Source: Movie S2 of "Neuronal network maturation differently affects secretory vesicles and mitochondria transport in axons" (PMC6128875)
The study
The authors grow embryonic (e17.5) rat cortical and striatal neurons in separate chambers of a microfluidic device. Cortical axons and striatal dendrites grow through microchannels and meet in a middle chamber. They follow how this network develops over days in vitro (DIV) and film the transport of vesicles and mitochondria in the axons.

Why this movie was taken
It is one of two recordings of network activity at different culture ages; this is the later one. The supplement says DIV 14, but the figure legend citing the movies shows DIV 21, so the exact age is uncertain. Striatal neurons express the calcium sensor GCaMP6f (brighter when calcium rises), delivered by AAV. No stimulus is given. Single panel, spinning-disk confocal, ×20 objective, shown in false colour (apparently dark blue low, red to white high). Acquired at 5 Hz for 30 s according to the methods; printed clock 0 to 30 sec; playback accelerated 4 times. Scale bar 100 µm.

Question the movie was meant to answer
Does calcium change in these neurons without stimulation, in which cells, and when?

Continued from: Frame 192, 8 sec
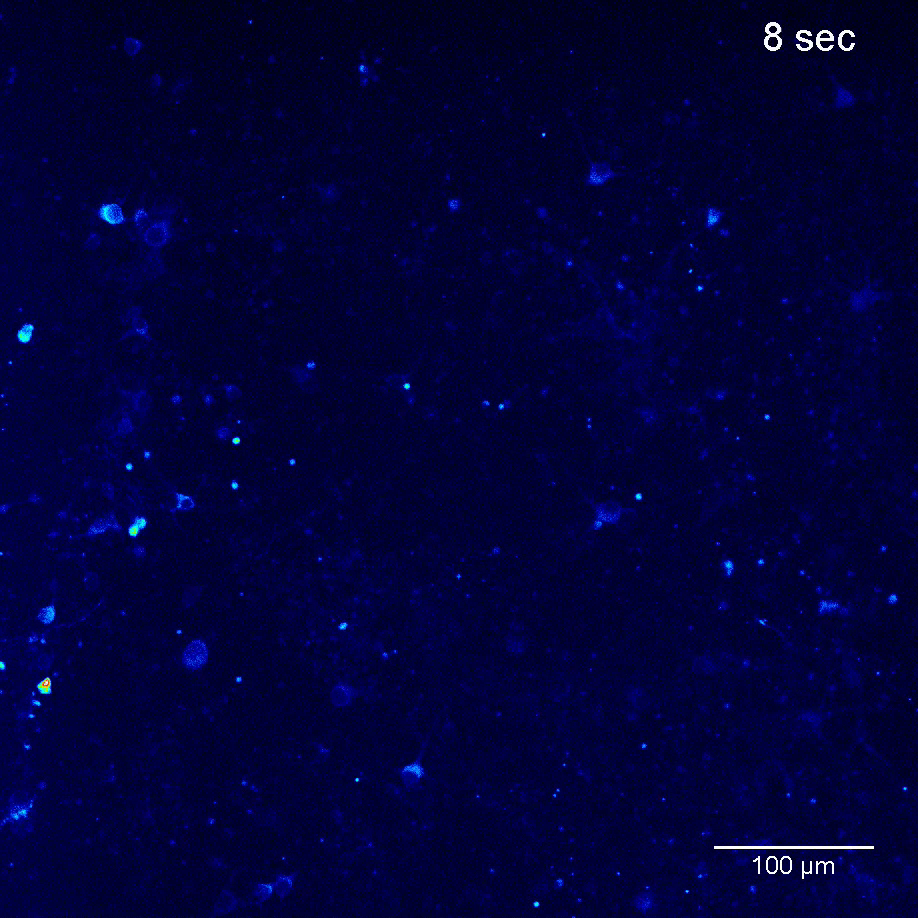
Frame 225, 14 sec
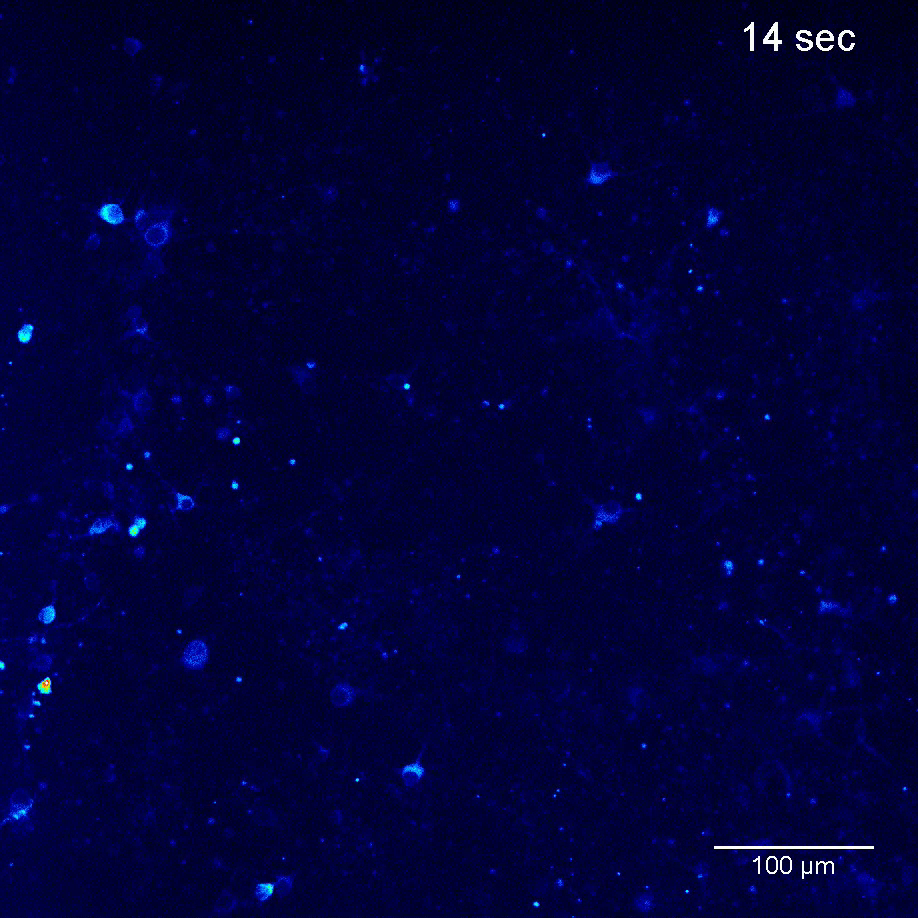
The striatal neurons fire and clear their second shared burst, replayed here, so this is not independent evidence of another event. Between 8.4 and 9 s, nearly silent cells load calcium in somata and long branched neurites, again led by the upper-left, upper-right, central and lower-central somata. By 10 s most thin neurites have dimmed, while many somata remain near their brightest, so the synchronous drive was probably brief and the somatic signal is largely the tail.

Two somata near the bottom of the field separate load from clearance. The one at the left edge is strongly lit at 9 s but nearly dark by 11-12 s, whereas the bottom-edge soma starts at comparable brightness, stays high through 11 s and is still raised at 14 s. A larger initial calcium signal therefore does not easily explain its slow tail; stronger buffering, weaker extrusion or continued spiking fit better, though sensor content could still distort the comparison. The two weakly responding central neurons fade to about a quarter by 12 s, and the large upper-left neighbour shrinks to a perinuclear ring by 13-14 s.

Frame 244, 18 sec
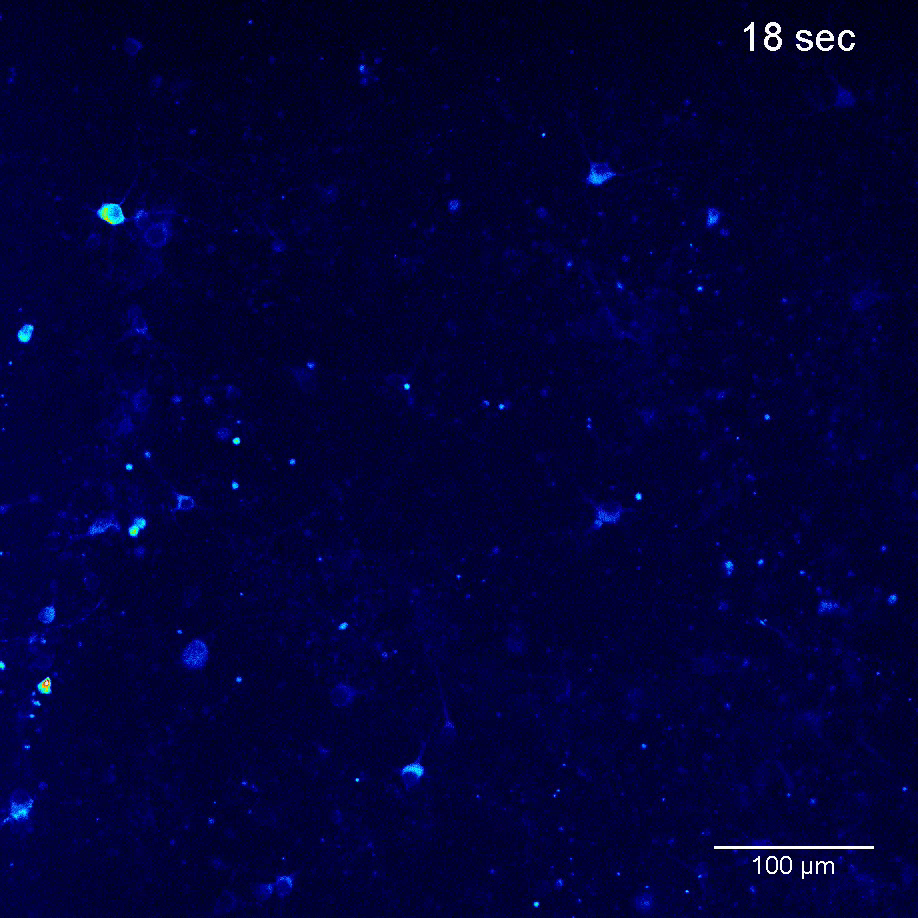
The striatal neurons finish clearing the second burst, rest, and a subset becomes weakly active at 18.2-18.4 s, in the replay. The bottom-edge soma is the last to recover, fading slowly and smoothly to near rest by 18 s, so even this slow cell has lost nearly all its load before the network fires again. Its tail therefore probably does not set the timing of the next burst.

The pause contains single-cell activity: the upper-right soma rises near 16 s, the upper-left near 17 s, and the upper-right and mid-left somata together near 17.6 s. The activity then widens. Calcium climbs in the upper-left, upper-right, central, lower-central and left-edge somata, thin processes appear around the upper-left soma, and a small cell beside the lower-central neuron lights with its ascending process. The large upper-left neighbour stays a dim ring. Such scattered, weak recruitment fits early synaptic drive or a few spikes in some cells; it falls far short of a burst, in which nearly all branched neurons load within 0.4 s. A common, probably cortical, input remains plausible but unseen.

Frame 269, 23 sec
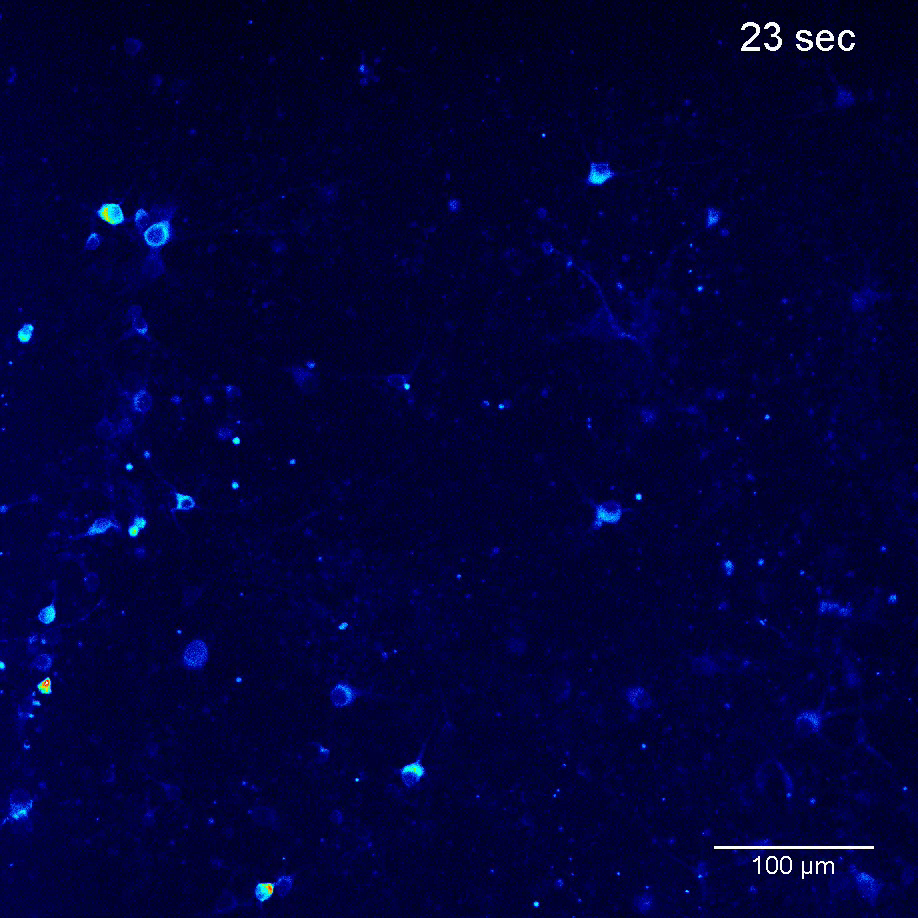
The striatal neurons let a small, brief activation subside, then fire the third shared burst, here replayed. The upper-left soma and its thin processes, lit at 18.4 s, dim again by 19 s. From 19.4 s the upper-right soma and then the upper-left, lower-central and central somata rise steeply, and by 19.8-20 s somata and long neurites across the field fill with calcium, about 11 s after the second burst began.

The precursor probably reflects weak input or a few spikes in a subset of cells. All four leading somata had taken part in it, as expected if they are more excitable or better connected to the source. The left-edge soma also took part, yet is among the last to join the burst, so responding early to weak input and leading a burst are not the same thing. Bursts in other cultured networks ignite when recurrent excitation recruits enough cells; here the unseen cortical neurons are the likely place for that.

Most thin neurites fade within about a second of the peak, while somata decline over the next 2-3 s. At 23 s the bottom-edge soma is again the slowest, and the upper-left soma is approaching its raised level.

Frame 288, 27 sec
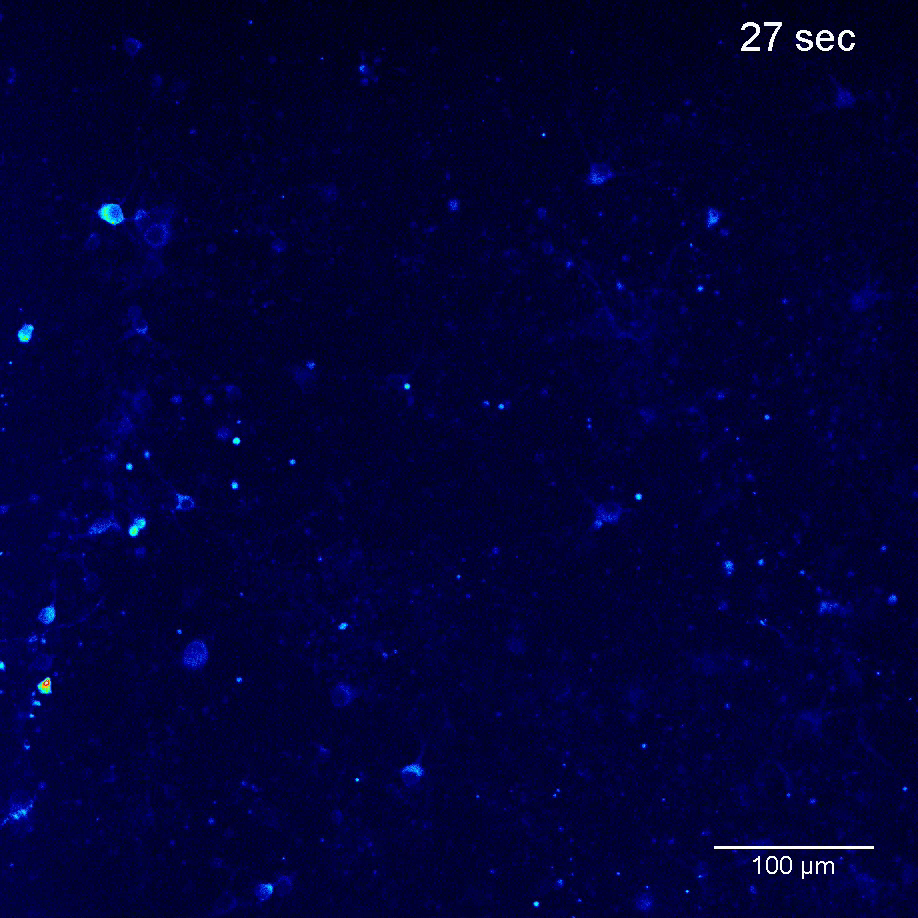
The striatal neurons finish recovering from the third burst, here replayed, and no new shared activity appears. The large upper-left neighbour declines steadily to a thin cytoplasmic ring around its nucleus by about 25 s, while the central and upper-right somata come near rest over the same seconds. The bottom-edge soma falls smoothly, with about half its signal left at 24.5 s and a sixth at 27 s, and the upper-right dendrite leaves only a trace.

The upper-left soma behaves differently. It rises briefly near 24.4 s and again near 26.4 and 27.2 s, each time falling back within about a second, while the unresponsive body near the left edge shows no such coordinated change. Its raised level is therefore not purely high sensor expression: occasional spikes, perhaps from a more depolarised resting potential, probably help hold calcium up. That would fit its strong part in the 18 s precursor and its early place in the bursts. A small dim body near the star-shaped soma also rises alone at about 25 s, so weak activity outside bursts is not confined to one cell.

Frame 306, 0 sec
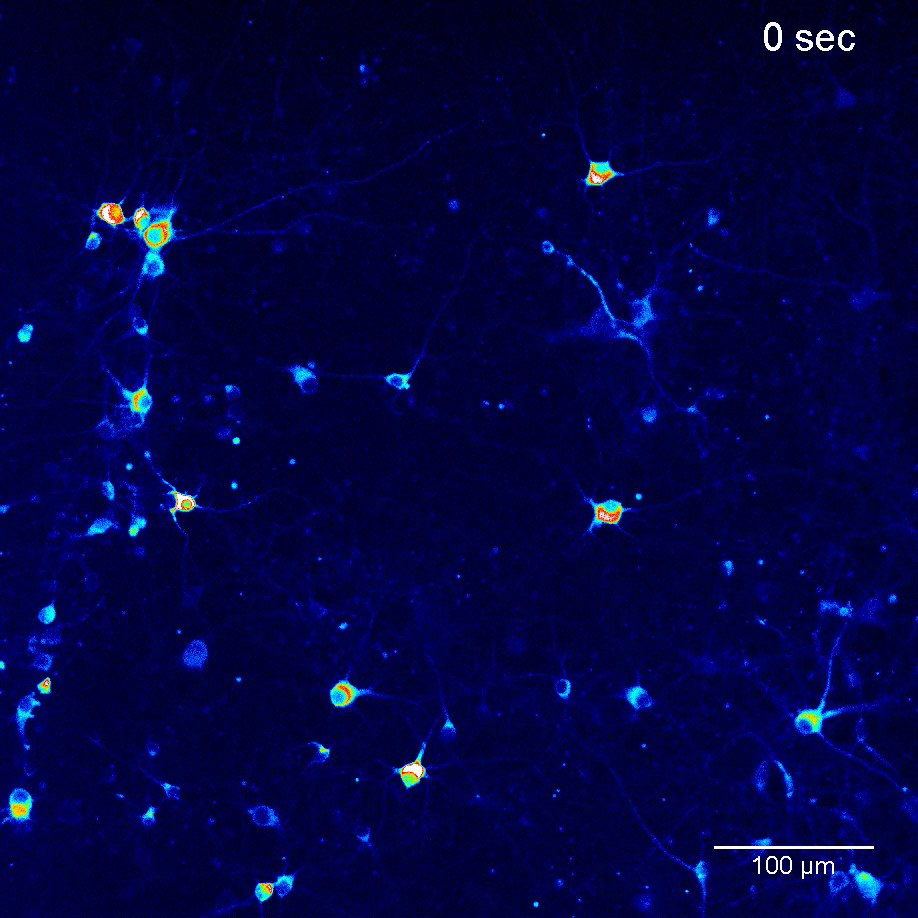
The striatal neurons fire no further burst before the recording ends; the clock then resets and the first burst is replayed again, so the sudden calcium load is not a fourth event. A few cells do become active: near 28 s the upper-right and left-edge somata rise slightly together with a few small cell bodies, and near 29.4 s the upper-left soma rises again. These are weaker and less widespread than the 18 s precursor, and nothing shows whether a fourth burst followed. The upper-left soma's repeated small transients support occasional spiking on top of a raised resting signal. Partial activation also does not always lead promptly to a burst: the small transients near 5.6 s were followed by almost 3 s of near silence.

At the restart, the thin neurites radiating from the upper-left cluster lose about 40% of their signal within 0.6 s, while the cluster's brightest soma barely changes. That is close to GCaMP6f's own decay, so the sensor may be hiding still faster clearance. It also suggests that the spikes loading these processes had largely stopped by the first frames, leaving the somata with slowly clearing calcium.

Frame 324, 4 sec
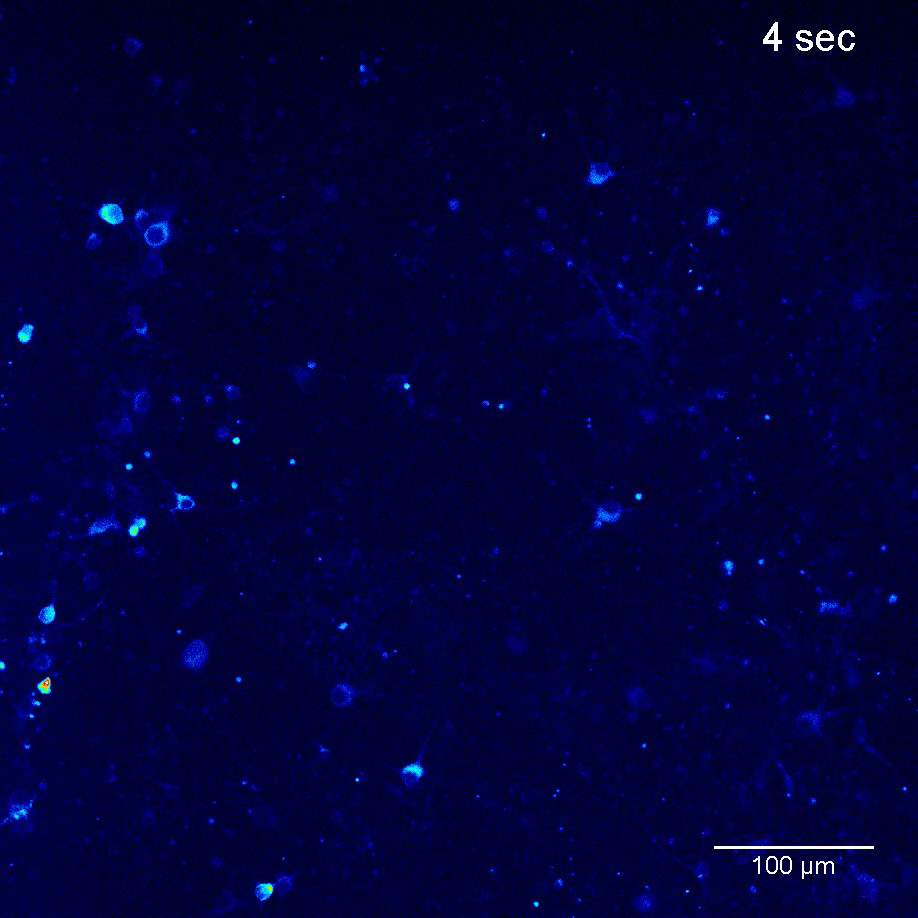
The striatal neurons again clear the calcium of the first burst. This is the second replay, so it adds no new event, and no cell fires again before 4 s. It does let me test whether a larger load explains slow recovery. The lower-central soma and the small star-shaped soma at left are saturated at clock zero, yet by 4 s both have fallen below the bottom-edge soma, which started lower. The soma at the left edge falls from a strong signal to a faint, speckled remnant by then. Peak signal therefore does not predict the slow tail in this burst either, which favours a difference in buffering or extrusion, although unequal sensor content remains a caveat.

In the large upper-left neighbour and the star-shaped soma, signal over the nucleus falls along with the cytoplasm, leaving a dim perinuclear ring. Calcium probably equilibrates through nuclear pores, but out-of-focus cytoplasm could also contribute.

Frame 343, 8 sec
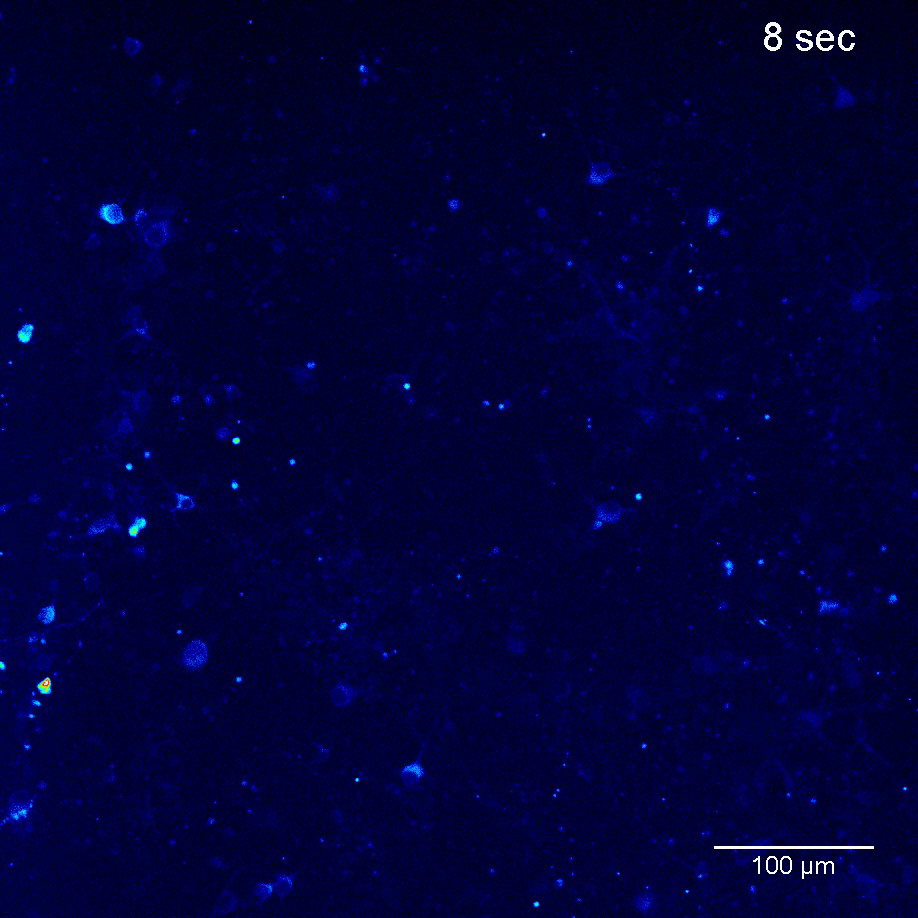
The striatal neurons approach rest after the first burst, in its second replay, so no new event is added. The bottom-edge soma is informative: it keeps nearly half its signal at 4 s, a fifth at 6 s and a trace at 8 s, a smooth decline about twice as slow as that of its neighbours. A decline without a late plateau or sudden drop gives no sign of spiking that continues and then stops; slow extrusion, strong buffering or slow release from mitochondria fit better. GCaMP6f near its binding limit could still hide part of the early fall, and a cell with little sensor can saturate at modest brightness, so a larger calcium load remains possible.

The large upper-left neighbour fades more gradually than the small soma beside it. The upper-left and upper-right somata rise slightly together near 5.6 s, then fall back without recruiting other cells of the field, so weak input or a few spikes can occur in the pause without igniting a burst. At 8 s a dim cell near the right edge is no more than marginally brighter than at 4 s, too little to count as early recruitment.

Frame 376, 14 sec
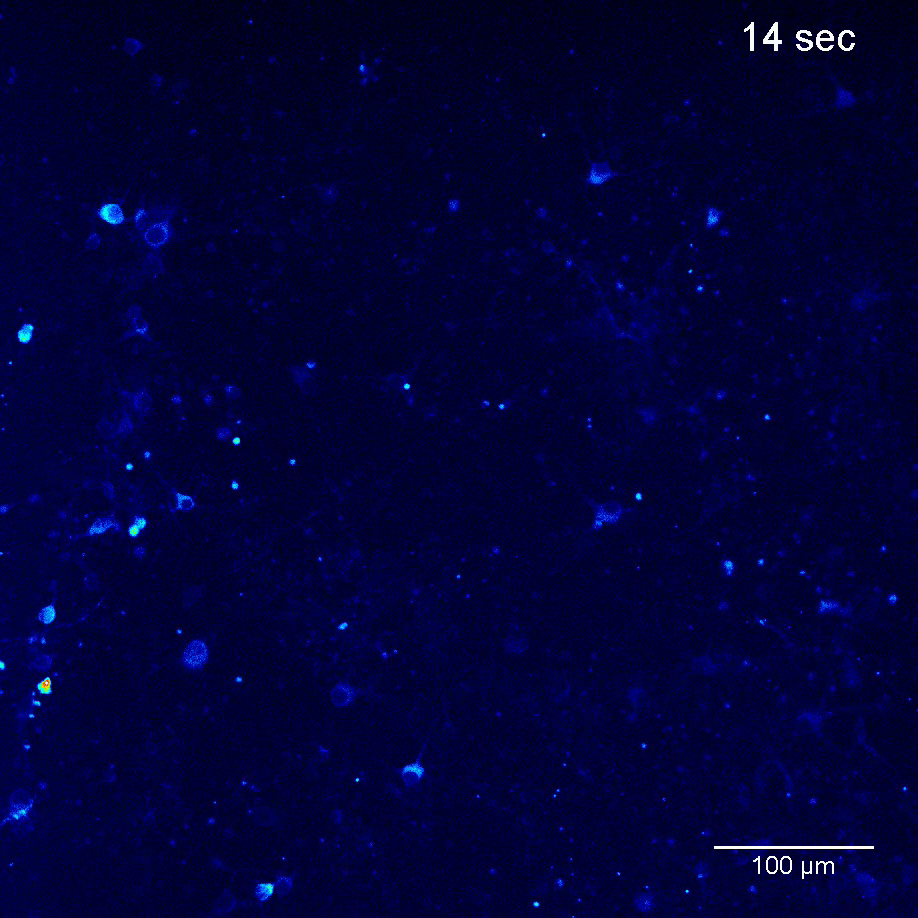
The striatal neurons fire and clear the second burst, in its second replay, so this is not a new event. Somata and long neurites are loaded by 9 s, most thin neurites fade by 10 s, and most somata approach rest by 13-14 s. A dim cell near the right edge fills its soma and a thick branching dendrite with calcium between 8.4 and 9 s. It responded much less in the third burst, and at clock zero it was only slightly raised. Shared bursts therefore need not recruit every cell equally; this one may sit near threshold or receive variable input.

Neighbours in the upper-left cluster allow a local comparison. The small soma starts near saturation yet dims sharply by 10-11 s, while the larger one beside it keeps a strong signal to 11 s and shrinks to a faint ring by 13-14 s. A small soma has more membrane for its volume, which would speed extrusion. Size cannot be the whole explanation, because the small bottom-edge soma is still raised at 14 s.

The brightest soma in the cluster returns close to its raised level by about 13 s, so the burst leaves no obvious lasting calcium load there.

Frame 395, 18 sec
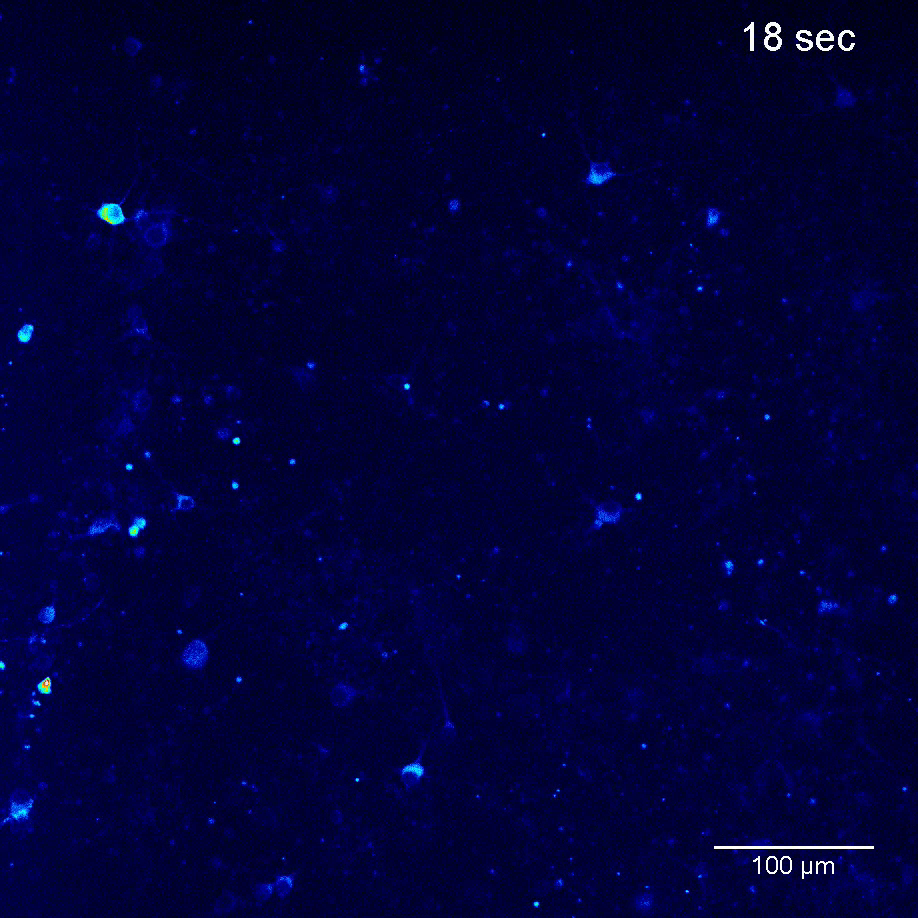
The striatal neurons are mostly at rest until about 17.6 s, then a subset shows the small precursor of the third burst at 18.2-18.4 s. This is the second replay, so the event is not new. Besides the upper-left, upper-right, central and lower-central somata, the soma at the left edge near the bottom brightens. A small separate cell beside the lower-central neuron rises with its ascending process, soma and neurite together, which suggests a few spikes invading the dendrite rather than local synaptic input alone. The small soma next to the bottom-edge cell also rises. The upper-right soma had already risen alone near 16 s.

Recruitment is selective: the large upper-left neighbour stays a dim ring, the star-shaped soma at left does not change, and the bottom-edge soma is still slowly losing calcium. Early responders are probably more excitable or receive stronger input. The bottom-edge soma fades smoothly, with about a fifth of its signal left at 15 s and very little by 18 s, so it reaches rest only as the precursor begins. Calcium-activated potassium currents during this long tail might restrain it, but that is a guess.

